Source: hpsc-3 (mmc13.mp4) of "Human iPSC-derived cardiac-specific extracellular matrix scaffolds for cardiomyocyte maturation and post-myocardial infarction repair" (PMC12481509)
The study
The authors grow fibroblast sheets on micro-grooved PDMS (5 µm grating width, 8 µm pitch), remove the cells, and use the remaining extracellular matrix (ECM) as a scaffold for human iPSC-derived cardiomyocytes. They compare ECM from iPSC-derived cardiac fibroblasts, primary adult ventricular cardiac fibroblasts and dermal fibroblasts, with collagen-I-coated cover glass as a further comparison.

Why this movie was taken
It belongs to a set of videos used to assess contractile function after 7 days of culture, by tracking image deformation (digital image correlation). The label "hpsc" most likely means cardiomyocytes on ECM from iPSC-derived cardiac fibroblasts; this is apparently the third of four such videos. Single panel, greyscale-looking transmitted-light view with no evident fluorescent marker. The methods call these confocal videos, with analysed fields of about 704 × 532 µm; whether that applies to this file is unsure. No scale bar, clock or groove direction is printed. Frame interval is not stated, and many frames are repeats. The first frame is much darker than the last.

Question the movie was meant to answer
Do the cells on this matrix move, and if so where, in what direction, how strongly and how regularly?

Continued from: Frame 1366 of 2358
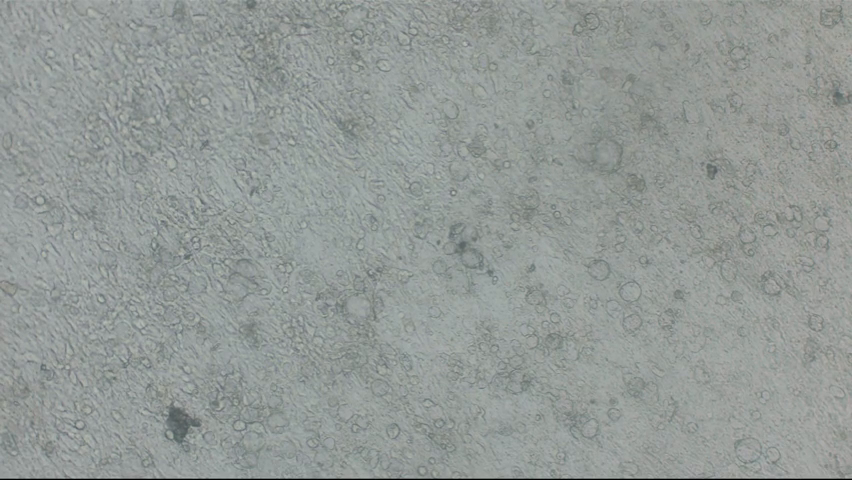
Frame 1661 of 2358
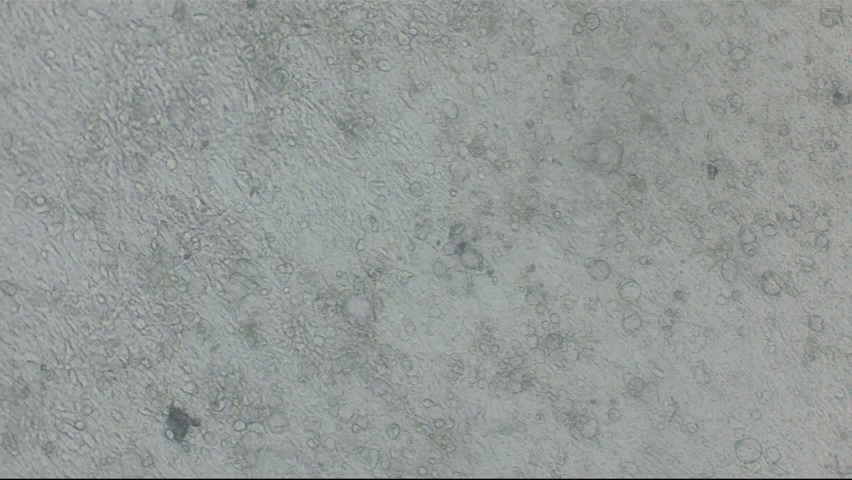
The cardiomyocytes complete five more beats, about 54 frames apart, and are partway through relaxing from a sixth at the end of the stretch. This last moment is therefore a partly contracted layer, not a resting one, and the patches of cells on both sides are still displaced from their diastolic positions.

Between the crowded edge and the sparser layer, the dark clump and its attached rings move only slightly, and the large pale round body hardly at all, so a view centred on them gives an impression of stillness. Texture beside them converges on slanted bands at each beat, and the areas flanking the bands widen. The shortening within those bands is not preferentially along the slant, and in the middle of the field it runs more nearly across it, so the visible grain does not by itself predict the pull. Beat strength has not declined, so there is no sign of fatigue or loosening adhesion.

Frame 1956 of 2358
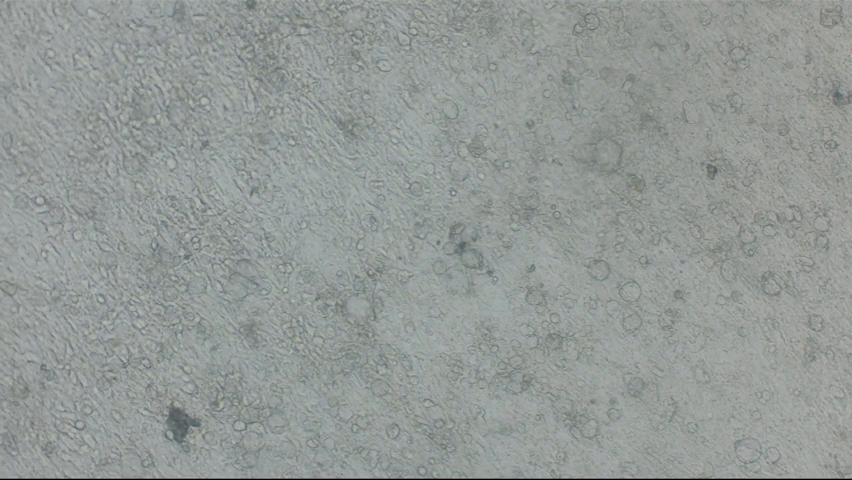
The cardiomyocytes finish relaxing from the beat in progress and beat five more times, about 54 frames apart. Peak displacement is as large as in the earlier stretches, so calcium cycling and force production remain stable; the movie does not show whether this comes from intrinsic pacemaking in one spot or from a network of automatic cells.

On the inner part of the crowded side, the short bar-shaped body, the large pale round body with its granular neighbours and the small dark speck keep nearly constant spacing even at peak contraction, while nearby slanted texture is pulled and recoils. Small motion at these bodies therefore reflects where they sit in the strain pattern. The resting shape after each beat is the same as before it, so repeated pulling has neither detached the layer nor left a lasting contracture. The stretch ends at rest.

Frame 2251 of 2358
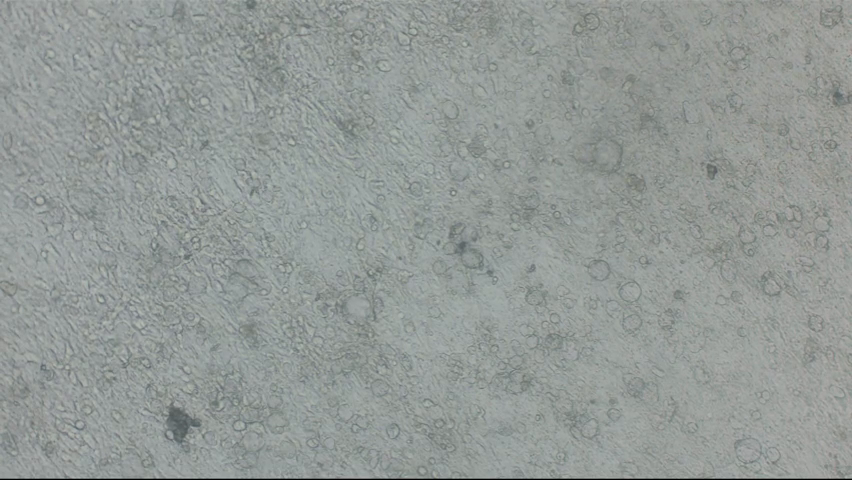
The cardiomyocytes complete five further beats, about 55 frames apart, and reach the very start of another at the end of the stretch. Rhythm, peak displacement and the pattern of moving patches all match those in earlier stretches, so this is a stable spontaneous beat, and no skipped or extra contraction appears.

The crowded and sparser sides still start together. That continuing synchrony means that the uneven distribution of rounded bodies has not broken the layer into separately beating islands, at least within this field. At the inner edge of the crowded cells, the large pale round body, its granular neighbours and the short bar-shaped body again sit in nearly stationary places. Their unchanged spacing shows that anchorage is holding, and the layer returns to its resting shape between beats, with no contracture or peeling from the matrix.

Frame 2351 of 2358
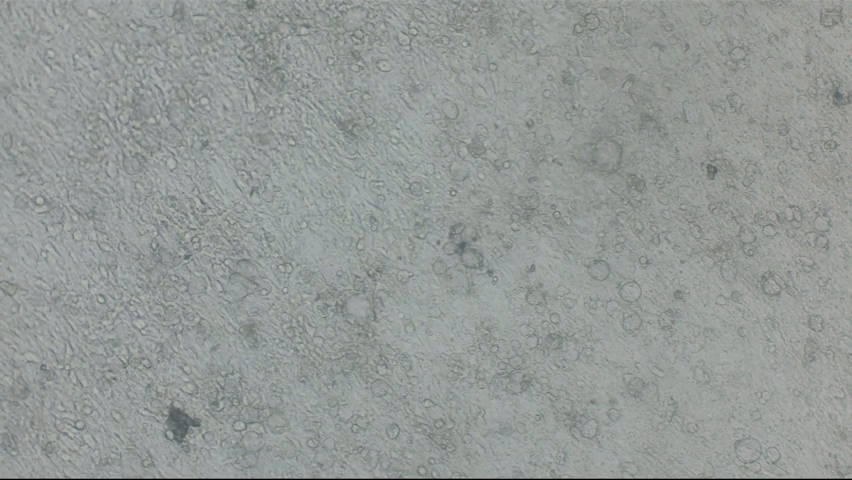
The cardiomyocytes beat twice more, starting near frames 2252 and 2308, and end the recording at rest. Both beats are at least as large as the first ones, and their pattern of displaced patches is the same. Within the crowded side, the large pale round body and the small dark specks hardly move, while texture around them and the small dark clump and rings on the sparser side are pulled and released.

For the movie's question, the layer moves throughout the field, on both sides, in many local directions that converge on patches and slanted bands. The motion is weak, a typical displacement being a small fraction of a ring's width and the strongest local shortening about 2%. It is regular, with about 54 frames between beats over the whole recording and a variation of about 6%, part of which comes from repeated frames. Calcium or voltage recording would be needed to locate the pacemaker and to explain why relaxation is less uniform than onset.

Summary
Human iPSC-derived cardiomyocytes, probably on matrix left by iPSC-derived cardiac fibroblasts, beat spontaneously and regularly throughout this movie. In such cells calcium entry triggers sarcoplasmic reticulum release and myosin shortens the sarcomeres; adhesions pass the force to the matrix, and junctions spread excitation and force between neighbours. None of these molecular steps is visible here; displacement of the cells' texture reveals their outcome.

The recording probably opens in the last part of a contraction, which relaxes by about frame 9 while the picture is still brightening for exposure reasons. From frame 9 to 41 the layer rests. It then contracts at about frame 44, peaks near 53 and relaxes, and repeats this 42 more times, up to a last beat near frames 2308 to 2323. Each beat rises within a few frames, stays above half height for about 15 frames and relaxes in a fast drop and a slow tail. The resting shape is the same after every beat, with no contracture, local creep or peeling. The beats are easily missed by eye because displacement is so small and the most conspicuous bodies lie in nearly still places.

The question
The movie answers it through tracked displacement. Where: nearly the whole field moves, the crowded and sparser sides to a similar degree, but in patches. Direction: there is no single axis; texture converges on local foci and slanted bands, and the areas between them widen. How strongly: most places move by about a hundredth of a ring's width, the most active ones by about a twentieth, and the strongest local shortening is about 2%. How regularly: 43 complete beats, 54 frames apart on average with a spread of about 6%, part of it from repeated frames, and peak displacement varying by about 3%. At 30 frames per second in real time this would be about 1.8 seconds per beat; the frame interval is not stated. A related study on iPSC-cardiac-fibroblast matrix reported 3.26 seconds per beat and a maximum principal strain of 0.005 [PMC10669368], measured over larger regions. Frames 41 and 53, or 157 and 177, show contraction against rest best. Companion recordings on collagen, on primary-fibroblast matrix and on the same kind of matrix also beat regularly, so regular beating alone does not set this matrix apart; one file cannot rank strength.

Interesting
1. Shortening does not simply follow the slanted grain. The grain crosses crowded and sparser areas, and bands of convergence run roughly with it, yet strain along it is no greater than across it. I am confident of the grain and the patchy displacement, but unsure whether the grain is cells, matrix or residual topography. Staining α-actinin, fibronectin and nuclei after tracking, with the groove axis recorded, would test whether myofibrils follow it.

2. Contraction starts almost together, but relaxation does not. Patches begin within about a frame of each other and differ by several frames in half-relaxation. Uneven calcium uptake, or early-relaxing cells being stretched by stronger neighbours, could explain this. I am fairly confident of the difference, though repeated frames limit timing. Fast calcium and voltage imaging of the same field, with and without pacing, would separate the two.

3. Smooth, pale rings are common on the sparser side, and several ride with the beat. They are therefore attached to a moving layer, so this area is not mechanically silent despite having fewer refractile outlines. They could be attached dying cells, large blebs or swollen cells. I am sure of their persistence, but not their identity. Viability and annexin V staining, membrane dye and focal stacks would distinguish these.

